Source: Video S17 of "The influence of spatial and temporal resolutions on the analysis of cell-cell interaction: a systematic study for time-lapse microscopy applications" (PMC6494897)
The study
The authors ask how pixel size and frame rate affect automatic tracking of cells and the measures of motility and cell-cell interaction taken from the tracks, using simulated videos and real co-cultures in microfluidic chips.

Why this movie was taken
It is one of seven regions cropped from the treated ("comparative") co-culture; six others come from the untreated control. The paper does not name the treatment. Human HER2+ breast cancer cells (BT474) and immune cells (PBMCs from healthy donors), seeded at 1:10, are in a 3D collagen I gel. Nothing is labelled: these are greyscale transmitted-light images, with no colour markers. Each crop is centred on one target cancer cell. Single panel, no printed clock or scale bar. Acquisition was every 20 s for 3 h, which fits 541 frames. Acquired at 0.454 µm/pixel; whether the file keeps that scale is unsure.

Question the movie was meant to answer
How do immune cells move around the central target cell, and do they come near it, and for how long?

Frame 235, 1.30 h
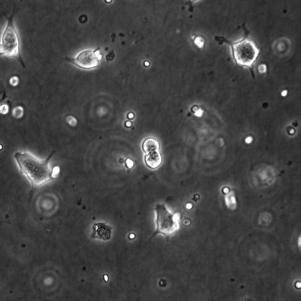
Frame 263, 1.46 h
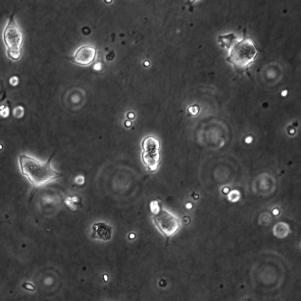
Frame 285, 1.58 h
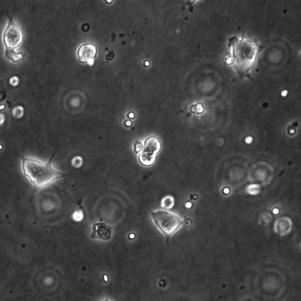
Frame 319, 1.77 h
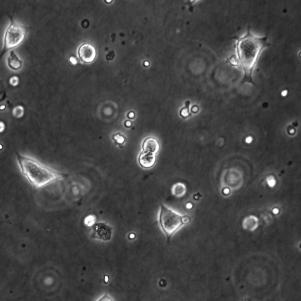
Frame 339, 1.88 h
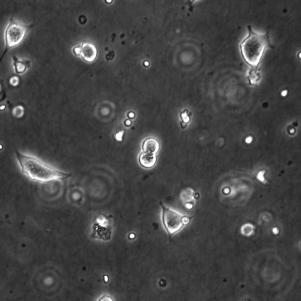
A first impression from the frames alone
One of the longest partnerships in the field is between two immune cells, lasting about an hour and a half. Seen: a crawler reaches a parked compact cell at about 1.2 h. The two overlap, separate by a narrow gap, exchange sides and branch until about 2.0 h. They then hold a fixed arrangement, a spindle with short dark spikes beside a round cell, until the round one leaves near 2.79 h. The crawler stops travelling after it joins. The notes record single episodes but not the total duration, the arrest, or the change from mobile to locked phases. Inference: this could be a monocyte or dendritic-like cell with a lymphocyte, homotypic adhesion, or two cells in the same matrix pocket. It outlasts either visit to the target, so dwell time alone does not mark tumour recognition.

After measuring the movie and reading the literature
Two immune cells pair up for 100 minutes
In a gel shared with breast cancer cells, two small immune cells met, crawled around each other for about 50 minutes and sat side by side for about 50 more before one left; one similar pair formed in an untreated control, but most of the other immune-cell meetings looked at were brief, and the cause is untested.

What could not be tested comes first: the movie has no depth data and no labels, so true adhesion, cell type and signalling are unknown, and I could not measure how often such pairs form. At least five other immune-immune contacts in the sampled frames were brief, against two that locked.

The partnership itself is real. A large bright crawler reaches a small compact immune cell at about 1.13 h and stays with it, apart from a short gap, until the small cell crawls off at about 2.80 h. For the first half both are mobile: they overlap, draw apart by a narrow gap, meet again and swap sides twice, the small cell deforming past the large one within a few 20 s frames. In the second half, about 49 minutes, they keep a centre distance of 11.0 ± 0.8 px at a nearly fixed angle in 150 of 150 frames. All frames are distinct and drift is about 1 px. The overlapping crop S16 shows the same sequence.

Parts of the first description need changing. The 'parked' cell had itself crawled in and settled only about 5 minutes before. The crawler stops about 50 minutes after joining, not on joining, and remains still after its partner leaves, so the partner need not be what holds it. Two of three dark 'spikes' are specks lying there from the start; they do not suggest a dendritic cell and leave open a shared sticky spot.

The duration is not exceptional. A static pair of small cells in this field stays adjacent for all three hours. A crawler is at the upper-left cancer cell for about 90 minutes with a gap, so comparing only with the two target visits is selective. In untreated control S8 two motile cells tumble, round up and stay together for 106 minutes to the end. Control S6 has only a static pair, whose formation is unseen. The motile-to-locked sequence thus appears in 2 of 3 fields checked by eye, one pair each.

The best reading is an ordinary adhesive encounter between stop-and-go immune cells (about 60%), with a shared matrix or debris spot the main rival (about 25%). Depth overlap is a fair worry for frames 207-284. Hidden intervals leave a small chance of swapped identities.

The paper measures only time near a target cancer cell and models immune-immune contact as repulsion. Immune doublets in blood and hour-long T cell contacts are known. What is left as new is live timing of two formed pairs in this gel. That is a reason to count all immune-immune contacts, not evidence of a rule.

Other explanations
(1) Shared matrix pocket or sticky debris, about 25%: FOR, both cells rest beside two specks that pre-date them, R paused there before C came, and C stays after R leaves. AGAINST: repeated side exchange; the S8 pair has only a faint speck some 10 px away. It can coexist with adhesion.
(2) Two cells at different depths, about 10% for the whole episode, higher for frames 207-284: FOR, C's ring look and full merging. AGAINST: after 310 both are sharp, deform round each other and keep their spacing. No z-data, so not excluded.
(3) Antigen-presenting cell with lymphocyte, or a synapse, about 5%: FOR, unequal size and C's processes. AGAINST: untestable without labels; two 'spikes' are debris.
(4) Different crawlers replacing each other, under 5%: no third cell enters in frames 225-372; swaps of R and C while hidden remain possible.
(5) Dead cells or debris: rejected for this pair, since both crawl; possible for the static doublet.

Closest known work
Nearest opened: PMC6592685 (passages): T cell-monocyte complexes in human PBMC, 29% of 105 with LFA1/ICAM1 at the interface. Same: immune-immune doublets from blood. Differs: sorted snapshots, no live duration, no gel or tumour cells.
PMC5775504 (passages): human T cells stay hours on cell-sized anti-CD3 spots, while crawling or stationary. Same: hour-scale contact with mobile and stable modes. Differs: artificial 2D spots, not another cell.
PMC7519062 (passages): same group's chip analysis; interaction time toward tumour cells; no immune-pair duration found in what I read.
Abstract only: PMC13622468 (PBMC doublet atlas), PMC4965216 (neutrophil homotypic aggregation), PMC5630614 (earlier chip tracking).
T cell-dendritic cell contacts in collagen and T cell-T cell synapses are known to me generally, but my searches did not return those papers.
Left as new: live timing of one formed-and-ended pair, and one formed pair still together at the end, in this collagen co-culture.

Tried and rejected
Duplicate-frame test: none, so times stand. Debris check: two of three 'spikes' pre-exist. First locked-phase track merged both cells (0.9 px apart) and its distance and speed were discarded for peak-based tracking. Automatic pair survey counted ring edges of single cells as pairs, split the known 180 min doublet into 275 and 136 frames, and caught only 46 frames of the focal pair; used only to point to candidates. S16 as a repeat: rejected, overlapping crop. Physical sizes not used: at 0.454 um/px these cells look too small, so the file scale is unsure. Not run: S13 by eye, and full tracking of all contacts.

